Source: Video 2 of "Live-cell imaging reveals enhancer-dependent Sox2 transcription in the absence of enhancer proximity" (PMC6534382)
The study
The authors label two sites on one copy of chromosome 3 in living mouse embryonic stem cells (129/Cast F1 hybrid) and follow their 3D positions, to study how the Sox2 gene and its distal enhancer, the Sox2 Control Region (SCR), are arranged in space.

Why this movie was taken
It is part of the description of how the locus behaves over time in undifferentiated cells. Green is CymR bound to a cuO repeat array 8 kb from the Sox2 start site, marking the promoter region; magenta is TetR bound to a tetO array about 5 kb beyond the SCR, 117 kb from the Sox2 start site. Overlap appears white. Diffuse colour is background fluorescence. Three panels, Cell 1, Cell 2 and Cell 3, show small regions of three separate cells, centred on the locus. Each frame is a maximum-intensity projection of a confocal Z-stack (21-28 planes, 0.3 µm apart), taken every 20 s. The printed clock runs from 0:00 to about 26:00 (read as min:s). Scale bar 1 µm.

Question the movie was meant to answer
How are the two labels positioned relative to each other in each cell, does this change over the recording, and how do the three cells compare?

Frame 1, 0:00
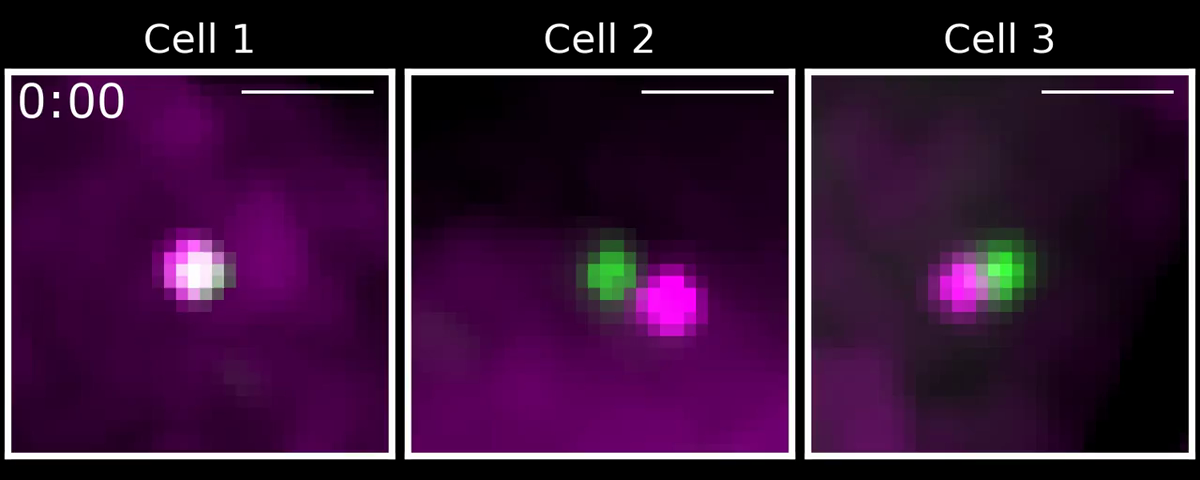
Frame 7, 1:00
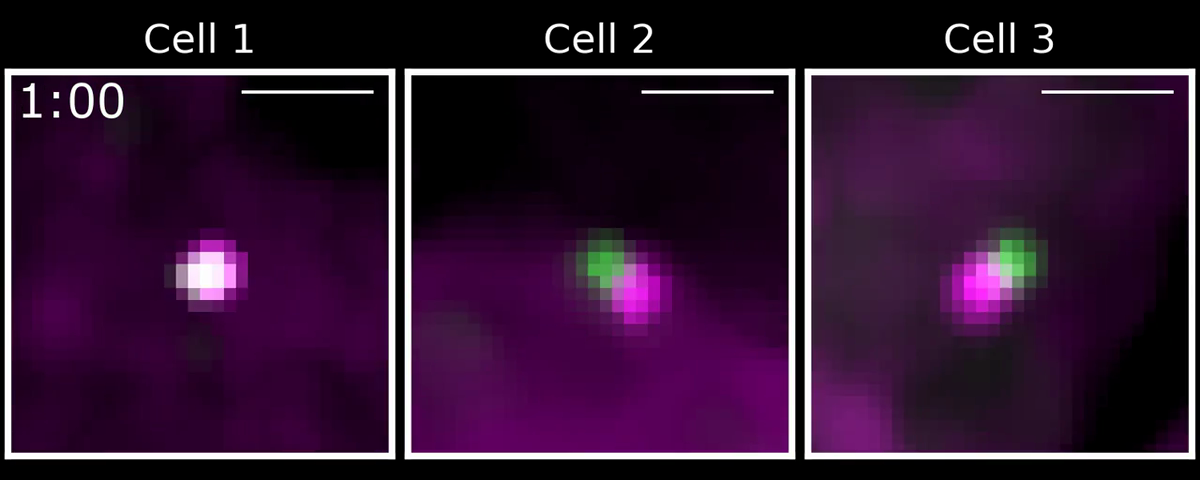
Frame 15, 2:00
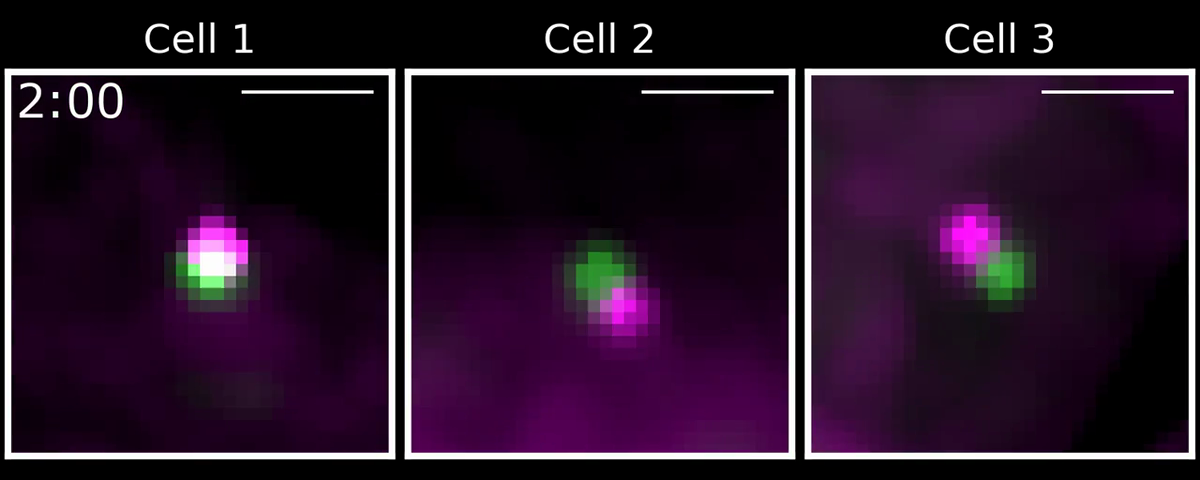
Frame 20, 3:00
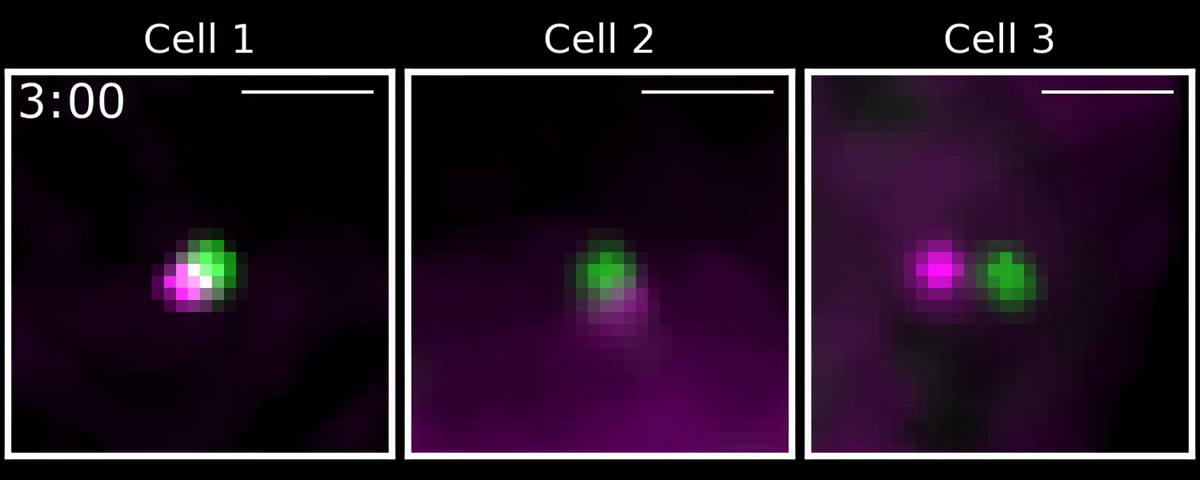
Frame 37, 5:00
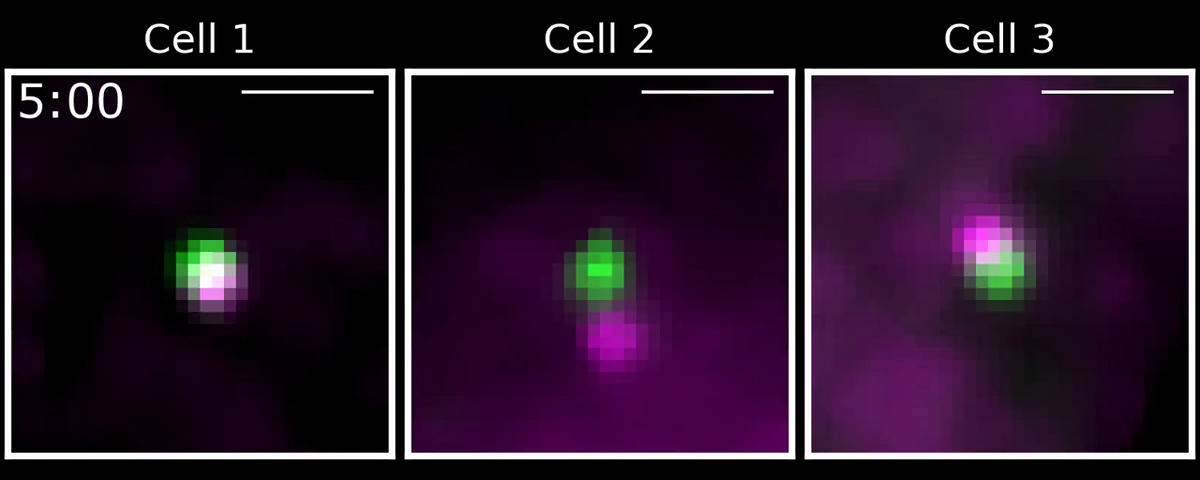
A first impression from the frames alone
Each locus keeps a preferred spacing far longer than its fluctuations last, so single cells do not sample the population range. Frames and notes: Cell 1 stays mostly within 0.2 µm (median 0.13 µm) and Cell 2 is mostly separated (median 0.46 µm) for nearly the whole 26 minutes, although the tags shift every 20 s. Cell 3 moves between regimes. Inference: there are at least two timescales, fast jostling of the fibre and a slowly relaxing folding or confinement state. A snapshot distribution of distances would then mix slow differences between cells with fast motion within them. If enhancer action depended on distance, Sox2 in Cells 1 and 2 would experience very different conditions for tens of minutes, though these presumably similar cells are all undifferentiated.

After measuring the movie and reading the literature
Gene–enhancer spacing differs between cells for many minutes
In two of three hand-picked stem cells the Sox2 gene and its distant enhancer keep a cell-specific spacing for most of 26 minutes despite jostling every 20 seconds, which the source paper already reports and which an ordinary jiggling chain can largely produce.

The observation holds in two of three cells. After removing duplicate frames there are 80 time points. The Sox2 and SCR tags lie a median 0.13 µm apart in Cell 1, 0.46 in Cell 2 and 0.26 in Cell 3 in projection. Cells 1 and 2 hardly overlap in distance, and 72% of the variance in that pair lies between the cells, although the tags shift 0.12-0.16 µm relative to each other every 20 s.

Three measurements go against the bold wording. Cell 3 opens to 0.5-0.9 µm from about 18 to 23.5 min and closes again. Over all three cells only 44% of the variance is between cells. The one cell of Video 5 drifts from 0.46 to 0.30 µm. 'Each locus keeps a preferred spacing' is therefore too strong: what is seen is slow wandering.

Depth and colour error do not explain the difference between Cells 1 and 2: the authors' 3D traces of the same cells stay near 0.2 and 0.6 µm (by eye), and lateral offsets are about 0.02 µm.

The reader inferred two separate timescales. A single-timescale model does fail. But one ordinary flexible chain, identical in every cell, has many relaxation times, and at matching step sizes it gives so wide a spread among 11 cells in 4-59% of trials, depending on the assumed size of the locus. Only Cell 1's tightness is rare, below 1% per cell, and it was picked from well over 100 tracked cells. So a slow folding state or confinement is possible but not needed; the cause is untested here.

The source paper reports the finding. Its abstract, a Results section, Figure 4 and the Video 2 legend say it, for these same cells; Figure 4B shows many cells and Figure 4D the fast-then-slow loss of memory, still about 0.25 at 20 min. The proposed MS2 test was also done there: bursting does not follow distance, by frame or by cell mean. That speaks against the suggested consequence for Sox2 activity.

The nearest outside result is Igh in B-cell precursors, where 90% of cells keep their own separation for an hour and 10% change abruptly; yeast tag pairs do so for up to ten minutes.

What is left, and was not found in the passages read, is that two of four unreplicated loci also keep the direction of their separation. The plain chain gives this too, in about 1-10% of cells. The finding is sound, already published and needs no new mechanism.

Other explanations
1) Extra constraint (crosslinks, gel, loops, confinement) giving truly different states per cell: about 20%. For: Cell 1's tightness is rare in the plain chain; a gel model was proposed for Igh. Against: not required once selection is counted; no perturbation here. 2) One-timescale motion plus chance: about 4%. At matching step sizes (relaxation 2-4 min, pooled spread) the 11-cell range occurs in 0.3-4% of sets and the steady direction never in 3,300 runs. 3) Hidden depth makes Cell 1 as extended as Cell 2: about 1%; authors' 3D traces stay near 0.2 and 0.6 µm (Fig 4A, a check, read by eye). 4) Colour shift or noise: about 2%; XY precision 10-16 nm, lateral shift about 0.02 µm, mean raw XY offset under 20 nm; fit-centroid disagreement is 0.02-0.08 µm, less than the 0.32 µm difference. 5) Sister chromatids or cell-cycle differences: about 3%, not testable here. Selection by the authors is certain and acts together with the best explanation.

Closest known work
PMC6534382 (source, opened by passages and figures): same cells, same claim, in 3D with many cells; nothing of the main claim is left as new. PMC6591236 (Khanna 2019, opened by passages): Igh VH-DHJH pairs in pro-B cells; 90% of cells fluctuate around nearly constant own means for an hour, 10% change abruptly; same phenomenon, other locus, explained by a weak gel. PMC5016949 (Dickerson 2016, opened by passages): yeast tag pairs with cell-specific means for 1-10 min. PMC9729113 (Mach 2022, opened by passages): 150 kb pair in mouse stem cells over 3 h, stresses dynamic folding and the role of cohesin and CTCF. PMC9882297 (fly enhancer-promoter pairs, opened by passages): two-locus motion fitted by ideal-chain theory, the kind of model used in a check. PMC9984193 (opened by passages): not directly about this.

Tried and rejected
Duplicate frames removed (171 to 80). Colour offset, panel-edge cropping, depth and fit method do not remove the Cell 1 v Cell 2 difference. The single-timescale null was rejected, but the fairer many-mode chain null largely was not; my earlier reading of two distinct timescales is withdrawn. Video 5 runs crashed twice on the scale bar and were redone. Not runnable: within- and between-cell variance over many cells (no per-cell table here) and longer tracks.

